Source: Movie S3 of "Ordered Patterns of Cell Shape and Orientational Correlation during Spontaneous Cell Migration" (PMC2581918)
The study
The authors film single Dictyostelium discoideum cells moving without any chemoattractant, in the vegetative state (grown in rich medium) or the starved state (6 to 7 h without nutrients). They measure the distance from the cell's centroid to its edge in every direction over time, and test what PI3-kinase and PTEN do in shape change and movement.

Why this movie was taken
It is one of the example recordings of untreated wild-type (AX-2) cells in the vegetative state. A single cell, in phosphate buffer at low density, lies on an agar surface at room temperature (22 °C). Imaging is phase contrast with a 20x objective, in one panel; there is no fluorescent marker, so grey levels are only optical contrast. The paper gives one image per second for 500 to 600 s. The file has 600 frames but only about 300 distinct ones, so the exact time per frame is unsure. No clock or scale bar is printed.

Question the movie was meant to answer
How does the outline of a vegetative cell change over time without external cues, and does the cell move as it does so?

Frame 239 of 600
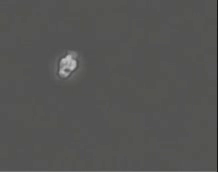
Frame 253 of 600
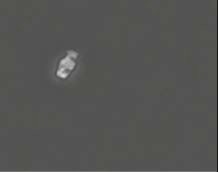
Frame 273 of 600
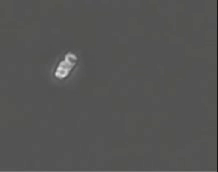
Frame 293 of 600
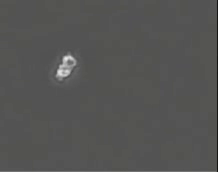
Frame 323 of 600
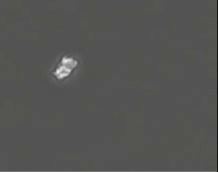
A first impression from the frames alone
The two-ended axis turns in one direction through about 90 degrees, with both ends moving in register. Seen: the axis is steep at 239-293, leans over through 323-349, is shallow at 359-393, and after a compact phase is tilted the other way at 445-462, always turning the same way. Activity at one end passes from the upper lobe to the neighbouring flank rim and then the lower flank. At the other end it passes from the lower lobe to the flank stubs and flank lobe, with a corner on the upper margin later. The summary calls this a swing back toward the first axis, but the ordered contact-sheet frames look like continued rotation past it. Inference: a two-fold travelling pattern of protrusion could move around the cortex, so that the cell reorients without translating. Sequential new pseudopods placed beside old ones on the same side would give a similar result. The background study measures edge distance in all directions, so an ordered rotation may already be part of its analysis.

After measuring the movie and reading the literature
Amoeba's long axis swings, then swings back
In one film, a vegetative amoeba that hardly left its spot turned its long axis by roughly 40 to 90 degrees as both ends shifted the same way round, then swung back, which fits the oscillating shape pattern that the source paper already describes.

The first reader saw a vegetative Dictyostelium cell turn its long axis one way through about 90°, both ends in register, and suspected a two-fold wave of protrusion. The result against this comes first: from a fixed point, the small steps of the two ends are unrelated (r=0.01 and -0.11 at two thresholds). The correlation of 0.40 that I found first arises because the centroid moves and couples both angles.

What survives is simpler. In one turn of one cell, the axis went from +63° at frame 239 to 23° near 393 and about -30° at 445-460, with 19 of 22 ten-frame steps in one direction. Each end shifted about 50-57° the same way overall, while the centroid moved about 5 px for a cell 32 px long. The first 40° is solid. The rest happens while the cell is nearly round, and the angle then depends on the threshold. In the images a shoulder grows beside the upper lobe and a stub, then a lobe, on the lower left flank as older tips go. That these are actin pseudopods causing the lean is not tested here.

The turn is not lasting. The axis had swung from 0° to +63° just before, and later returned to about 0°. Handedness is 0.72 in the window and 0.16 overall. Surrogates without handedness give a turn this large 56% of the time, and one as large and orderly 5.6% of the time. Four of five other movies show axis changes of 80° or more, though only S1 is clear by eye.

The best account is one swing of a shape oscillation. The autocorrelation has a weak checkerboard with equal side peaks, and the paper-like wave amplitudes are nearly balanced (4418 and 3591). Against this, a raw spectrum leaned to one hand (0.54 to 0.24), and the 'rotating' control S2 did not score as handed, so my test of handedness is weak, though it does pick out the drift in S1.

The source paper already covers the behaviour. It captions this movie 'Oscillating WT vegetative cell' and models oscillation as left- plus right-handed waves. It plots vegetative oscillation and changes of handedness (Fig 2B a check, Fig 3B a check, Fig S1) and an oscillating cell with drifting paired bands (Fig S5). A later paper describes ordered placement of successive pseudopods. Nothing new is established; one brief drift in one cell remains a weak lead.

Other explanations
1. A true two-fold travelling wave during 239-400 (rotation pattern). For: sloping paired bands, both ends net about -50 to -57°, A+ 0.54 vs A- 0.24 in the raw spectrum. Against: no step-by-step register from a fixed point (r=0.01 and -0.11), upper end jumps and the axis has a plateau, the turn reverses, near-balanced A+/A- in the ACF. Probability 0.12.
2. Independent, chance-ordered pseudopods at the two ends, with no pattern. In 2000 surrogates without handedness, 56% held a 224-frame turn this large and 5.6% one this large and this one-directional. Uncorrelated end steps fit. Against: the paper's classification and the checkerboard ACF, though that rests on only about two alternations. It also overlaps with the main reading. Probability 0.08.
3. Rigid pivoting. Against: lobes form and vanish and the outline changes. Probability 0.03.
4. Artefact of segmentation or compression for the whole event. Against: threshold agreement up to about 400. Probability 0.02; higher for the 425-450 part alone.

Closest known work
Nearest: PMC2581918 (source, opened), same analysis and same pattern class as this movie; only this one lean is not described singly. PMC2668753 (passages opened): split pseudopods arise about 55° from the last and alternate sides about 3 to 1, de novo ones have no side bias; same stepwise placement idea, but about successive pseudopods of moving cells, not two ends. PMC3305346 (passages opened): curvature waves run front to back in migrating cells; here the cell is two-ended and barely moves. PMC2358978 (not opened, title and abstract opening only): centroid motion. Killich et al. known only through the source's citation. Left as new: nothing established; at most the description of one drift within one swing.

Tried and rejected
End-to-end register by correlated steps: rejected after the fixed-point test. A 90° run as proof of handedness: rejected by surrogates. S2 as a positive control for rotation: failed (ratio 1.23). Threshold 40: fragments the cell at 385-490. Threshold 15 on S1, S2, S6: failed because of halos; replaced by per-movie thresholds, S6 still poor. Detrended end tracks: r=0.23. Exact duplicate frames: none detectable through compression noise, so time is in frames. Fig 2B cell 3 as the plot of this movie: not matched by eye. Test over many vegetative cells: cannot be run with one oscillating vegetative movie.

